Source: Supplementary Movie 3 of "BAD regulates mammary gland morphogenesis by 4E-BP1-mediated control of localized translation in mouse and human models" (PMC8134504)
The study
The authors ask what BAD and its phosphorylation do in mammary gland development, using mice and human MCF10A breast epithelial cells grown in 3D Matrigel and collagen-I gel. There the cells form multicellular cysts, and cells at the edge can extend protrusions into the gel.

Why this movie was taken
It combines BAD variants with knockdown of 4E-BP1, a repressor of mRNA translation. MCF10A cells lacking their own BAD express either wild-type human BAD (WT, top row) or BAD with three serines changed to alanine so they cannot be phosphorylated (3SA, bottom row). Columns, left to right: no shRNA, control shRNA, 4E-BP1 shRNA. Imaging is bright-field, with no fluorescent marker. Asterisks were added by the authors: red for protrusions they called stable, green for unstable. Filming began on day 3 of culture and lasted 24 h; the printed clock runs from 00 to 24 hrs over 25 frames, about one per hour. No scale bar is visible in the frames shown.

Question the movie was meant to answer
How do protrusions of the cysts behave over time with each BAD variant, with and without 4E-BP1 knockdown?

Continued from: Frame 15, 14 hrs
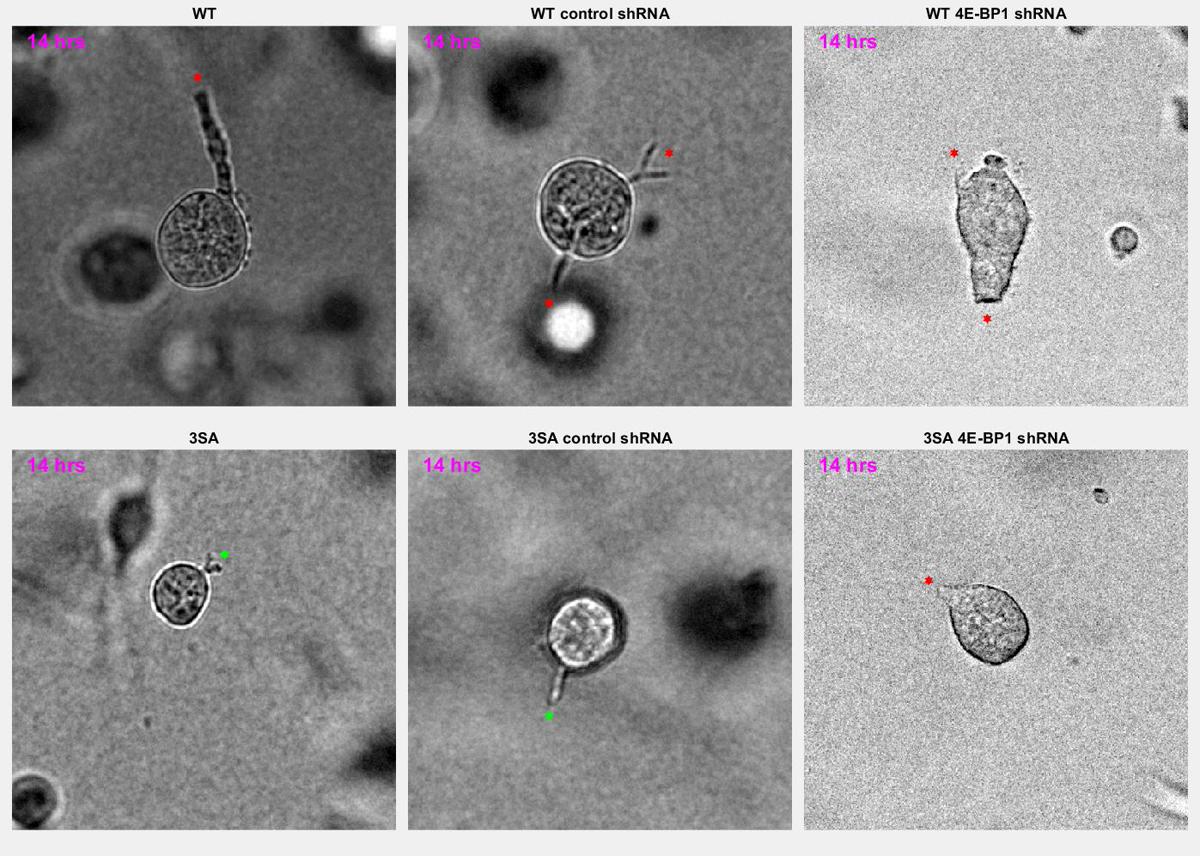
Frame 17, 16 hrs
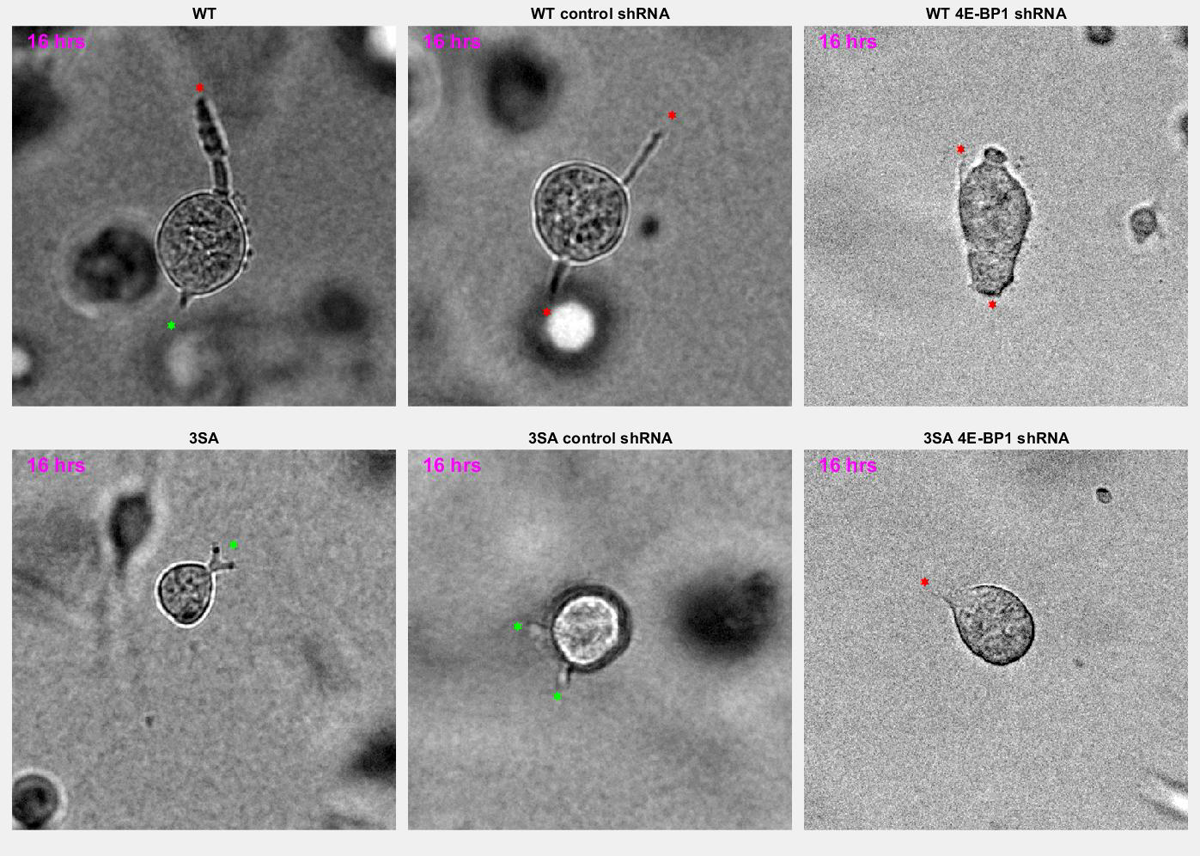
Branching proves to be a reversible search step, and both BAD variants use it. In the WT control, the two-branched process becomes one straight extension by 15 hrs and is longer by 16 hrs, as if one branch kept its grip while the other was withdrawn or merged. Its other process persists, but the streak across the cyst is gone, weakening my idea of a cell elongating outward there. The 3SA cyst's knobbly process opens into a clear Y, so unphosphorylatable BAD does not block branching.

The 3SA control starts a second process by 15 hrs, then shortens its older one by 16 hrs, continuing its turnover of sites. The WT cyst keeps its long process, slightly shortened, while again extending a short opposite one.

Both knockdown cysts keep their sites. The WT lower end becomes shorter and broader, with a transverse line that may be a cell boundary, while the 3SA process draws out thinner and sharper, probably tip remodelling on a retained base.

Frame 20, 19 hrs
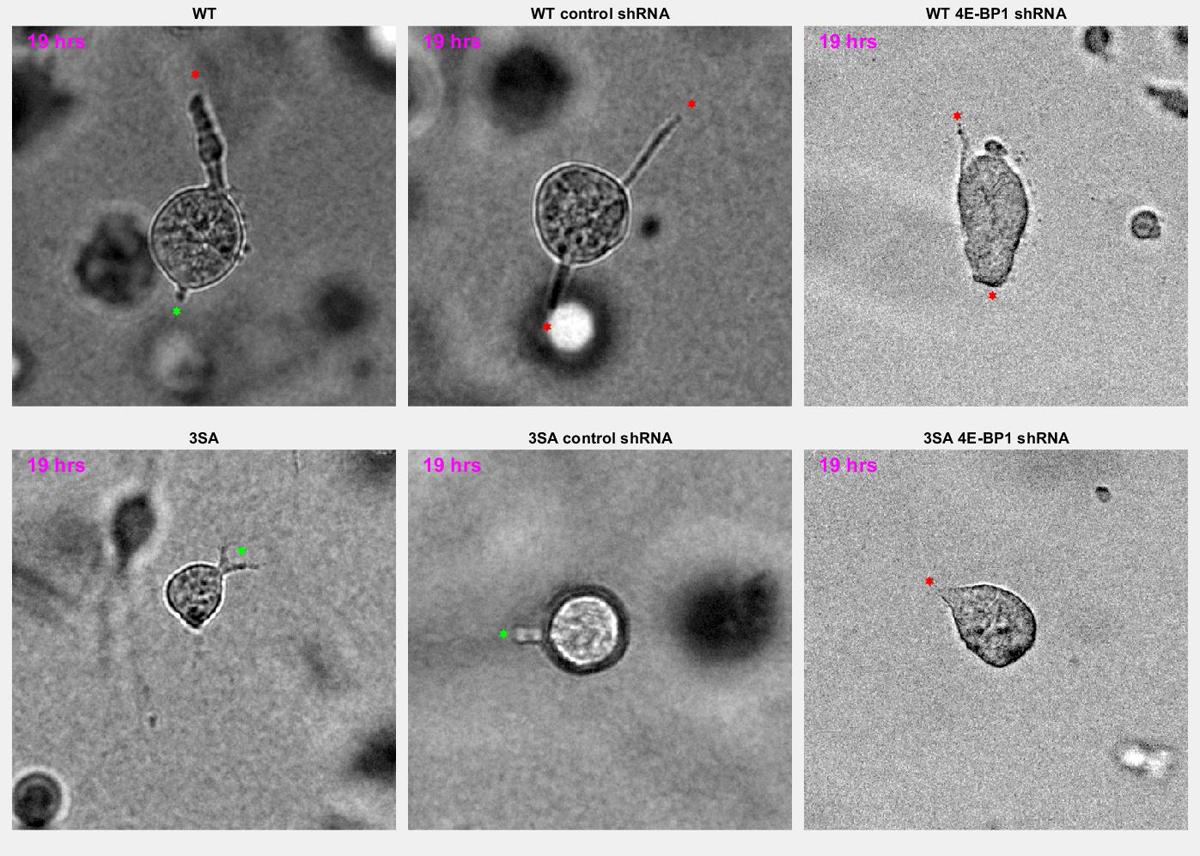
Both BAD variants are now maintaining protrusions for hours, so what varies is how well each is reinforced. In the WT process, an oval, dark-rimmed body about a quarter of a cyst diameter wide takes shape midway along by 18 hrs. That size and outline would suit a nucleus, so a whole cell, and not just cytoplasm, is probably moving into the process. The cyst's opposite process shrinks to a stub, and the WT control's longer process advances further.

The 3SA cyst has kept its forked process since 16 hrs, one branch lengthening while the other thins, as if the better-gripping branch is favoured. This site dates from about 12 hrs, so my statement that 3SA cysts without knockdown keep losing their sites was too strong. The cyst has also become pointed at its far pole, where a dark patch sits. Its control still shows turnover: one of two processes is gone by 17 hrs, while the other becomes a straighter, thicker shaft.

The WT knockdown cyst's upper corner shoots out a long, thin process by 17 hrs and partly shortens it by 19 hrs, confirming that a nearly silent site can reactivate. Its lower end narrows by 18 hrs and squares off again by 19 hrs. The transverse line fades but a notch stays on the flank there, so a cell boundary remains possible. The 3SA knockdown process broadens at its base while its tip barely moves, probably because cytoplasm enters an anchored process under tension.

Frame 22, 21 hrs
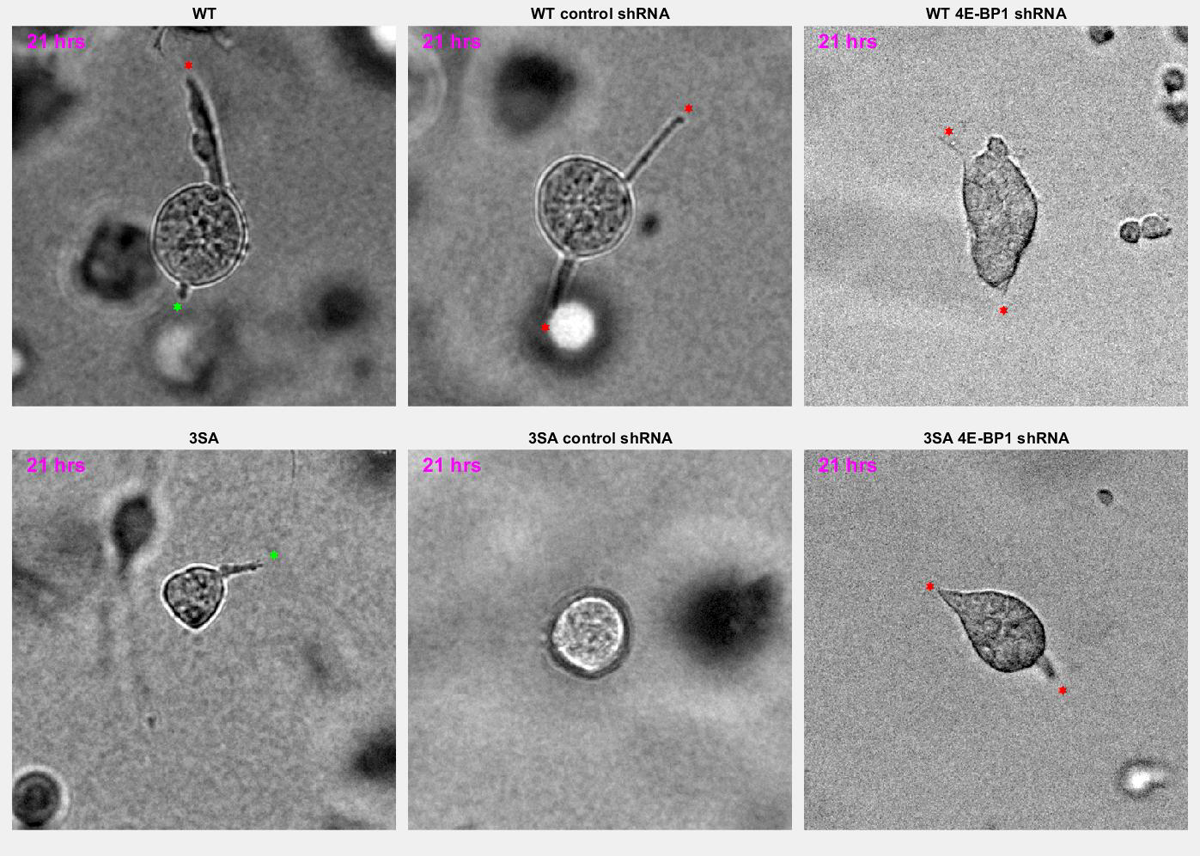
The same 3SA protein accompanies opposite outcomes here: its control cyst withdraws everything, while its knockdown cyst adds a second process. The 3SA control's established shaft shrinks by 20 hrs as a short second process appears, and by 21 hrs only a tiny bead marks the shaft's base. The thickening I noted earlier therefore did not secure it; release of adhesions followed by actomyosin retraction would fit, though focus shifts in the same hour and could hide fine remnants. In the 3SA knockdown cyst, a process emerges opposite the old one by 20 hrs and lengthens slightly, aligning the cyst along one axis. It grows from the rear face that lost its earlier extensions at 01, 06 and 08 hrs, so this face has kept probing. The authors mark this one stable, but two hours cannot confirm that.

The 3SA cyst's fork resolves into one straight, longer process, supporting selection of the better-gripping branch. The WT process also advances toward a spiky cell that has come into view, though guidance or contact is unproven. The WT knockdown cyst's upper process thins and splays while its lower end sharpens to a fine tip; a round cell nearby becomes a pair, probably by division. The WT control holds steady.

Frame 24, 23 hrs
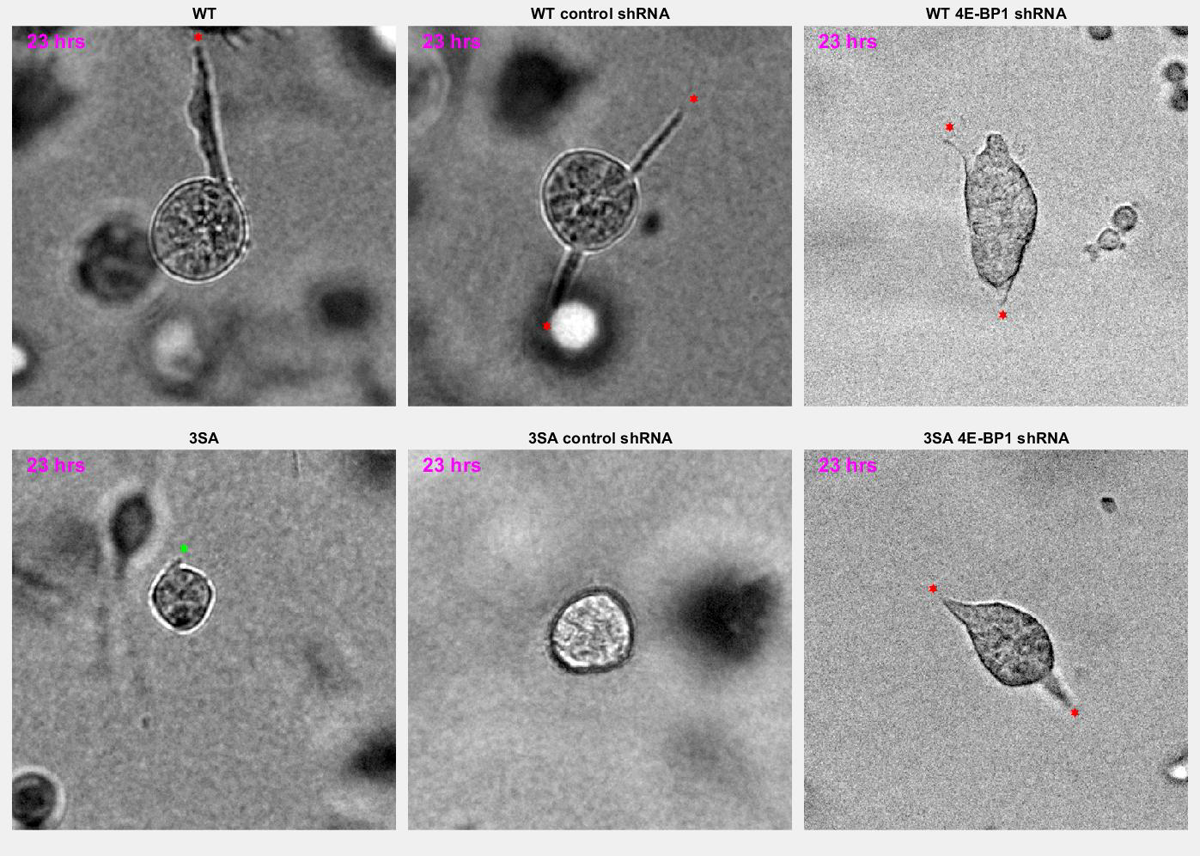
The 3SA cyst has dismantled a protrusion it had kept for about ten hours, so neither age nor winning a branch contest secures one. Its straight process shrinks to a stub by 22 hrs and is gone by 23 hrs, while the cyst rounds up and starts a tiny process elsewhere on its edge. Loss of matrix grip followed by actomyosin retraction would fit, and it weakens my idea that the surviving branch was the better anchored. The 3SA control stays bare, without replacing what it lost, even though its surrounding contrast has partly recovered.

The 3SA knockdown cyst instead lengthens its newer process and widens its base, now three hours old, while the older one becomes slimmer. Both persist as the cyst elongates along their shared axis, as expected if each end holds the matrix.

The WT cyst loses its opposite stub by 22 hrs, then extends its long process almost to the spiky cell, stopping just short. The bulge within it moves outward, from about 0.4 to 0.75 of a cyst diameter from the cyst, as if a cell body is travelling along the process behind its tip. The WT control keeps both processes. The WT knockdown cyst keeps its fine upper process and lengthens its thin lower tip, and its apex has drawn up into the small body that sat on it as a separate cap until 19 hrs, perhaps a cell rejoining the cyst.

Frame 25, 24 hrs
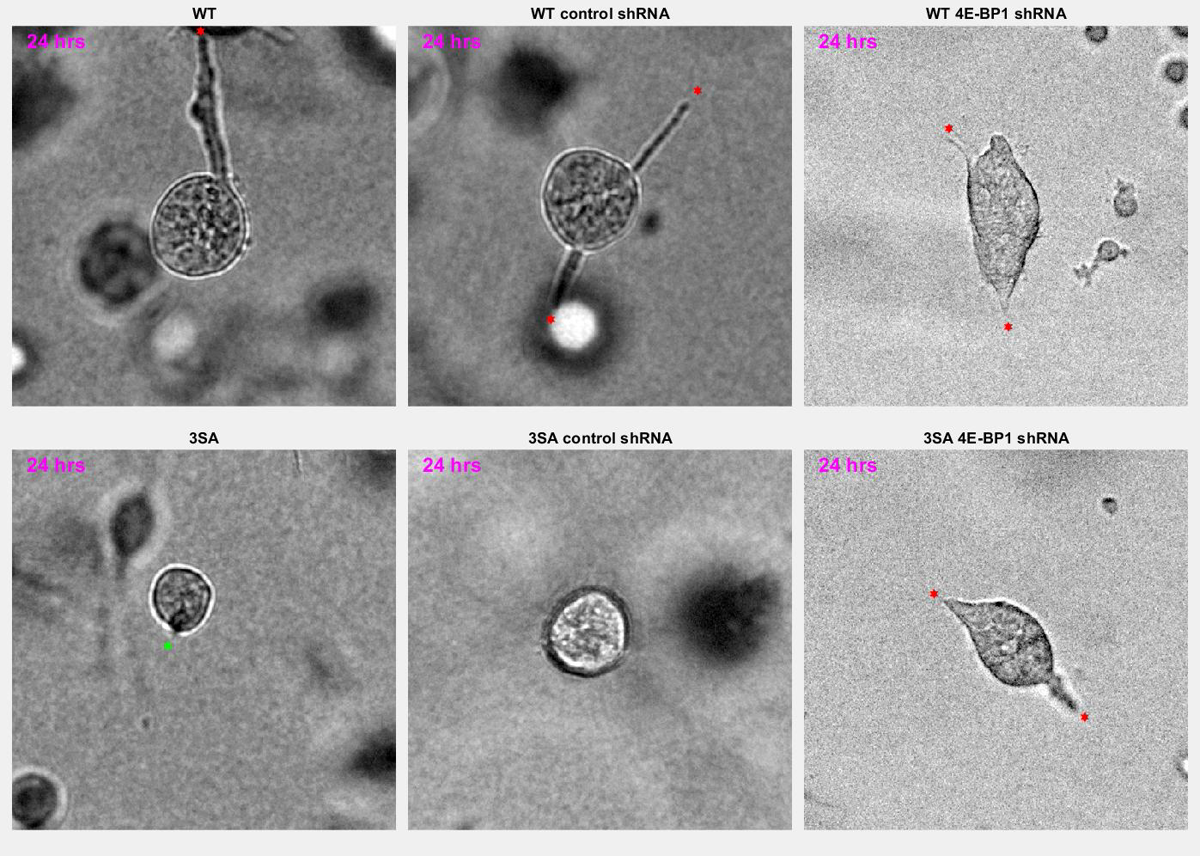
The 3SA cysts end the day still without a lasting protrusion, while the 3SA cyst lacking 4E-BP1 holds two. The 3SA cyst drops its tiny process within the hour and starts another on the opposite edge, at the pole with the dark patch, so it can still initiate; its control stays bare for a third hour. Neither is collapsing: the 3SA cyst is about a fifth wider than at 00 hrs, so loss of protrusions is unlikely to mean that the cyst is dying. The 3SA knockdown cyst lengthens its newer process, which becomes darker and knobbly, probably as cytoplasm enters it, and keeps its older taper.

The WT process, now about one and a half cyst diameters long, reaches the edge of the spiky cell, though overlap in depth could mimic contact. The WT control's processes persist almost unchanged. The WT knockdown cyst's lower end draws out into a longer cone behind its fine tip, as if the body is following an anchored point. The nearby cell pair has separated, one cell bearing an irregular protrusion.

This fits a model in which unphosphorylatable BAD weakens protrusion maintenance through 4E-BP1's restraint on translation. In breast cancer cells in collagen, blocking translation likewise lets protrusions start but not last, without apoptosis (PMC4643311). However, translation was not measured, each condition shows one cyst, and the knockdown cyst already had its process at the start.

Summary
MCF10A cysts repeatedly push cell extensions into Matrigel and collagen, then reinforce, reshape or withdraw them, probably through actin assembly, matrix adhesion and myosin pulling. At 00 hrs, both 4E-BP1 knockdown cysts already held developed protrusions, while the others were round or had only short ones. The WT cyst started a process by 02 hrs, thickened it and kept it to 24 hrs, exceeding a cyst diameter by 13 hrs; a nucleus-like bulge, visible from 18 hrs, later moved outward along it. The WT control withdrew its first stub to a trace by 04-05 hrs, grew a process elsewhere at 06 hrs and regrew one at the stub's site by 07 hrs. That second one nearly vanished at 09 hrs, re-formed by 10 hrs, and both lasted to the end. The 3SA cyst and its control kept initiating, extending and losing protrusions; one forked 3SA process lasted from about 12 hrs but was gone by 23 hrs. Meanwhile the 3SA cyst widened by about a fifth, so it was not shrinking away. The 3SA knockdown cyst lost small rear protrusions by 01, 06 and 08 hrs, kept its original site throughout and added a lasting rear process from 20 hrs. Phosphorylatable BAD probably supports maintenance by relieving 4E-BP1's restraint on translation, but translation was not measured.

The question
Partly answered. WT cysts, with or without control shRNA, build protrusions that persist for many hours (13, 19 and 24 hrs). The 3SA cyst and its control initiate, elongate and, in one case, branch protrusions, but lose them all (compare 13 and 19 with 24 hrs). With 4E-BP1 knocked down, the 3SA cyst keeps one site from 00 to 24 hrs and gains another, resembling rescue; the WT knockdown cyst keeps two active sites of changing length. The authors' companion movies agree on the BAD difference: other WT cysts hold long processes while other 3SA cysts turn theirs over, including one given the caspase inhibitor z-VAD-fmk, so caspase-driven death is an unlikely cause. Elsewhere, breast cancer cells with translation blocked start protrusions but cannot keep them (PMC4643311), which fits. The labels are imperfect, since a "stable" WT control process almost disappeared at 09 hrs and an "unstable" 3SA site lasted ten hours. Each condition shows one cyst, the knockdown cysts began with protrusions, and no control combines knockdown with restored 4E-BP1, so neither frequency nor causality is established.

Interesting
First, protrusion sites seem to outlast their tips: the WT knockdown cyst re-extended from its lower site by 06 hrs and its nearly silent upper corner by 17 hrs, and the WT control regrew a process at its withdrawn stub by 07 and again by 10 hrs. Site reuse therefore does not need 4E-BP1 loss. Retained adhesions or aligned collagen could mark these sites. Fairly sure; image paxillin and collagen together, then cut fibres by laser.

Second, forks resolve into one process in WT (06 hrs), WT control (15 hrs) and 3SA (21 hrs), yet the 3SA survivor is later lost. Choosing a direction may be separate from securing it. Fairly sure of the resolution, less of the meaning; track labelled actin and adhesions at minute intervals.

Third, control-type WT cysts here stay round with narrow, tube-like processes, whereas knockdown cysts stretch into cones along an axis (24 hrs). 4E-BP1 loss might loosen cell-cell cohesion: in cancer epithelial cells it raises Snail and represses E-cadherin (PMC4171609). But the difference exists at 00 hrs, and some WT cysts without knockdown in the companion movies are also teardrop-shaped or drawn out, so cyst variation may explain it. Low confidence; measure many cysts, with E-cadherin staining, traction imaging and myosin inhibition.

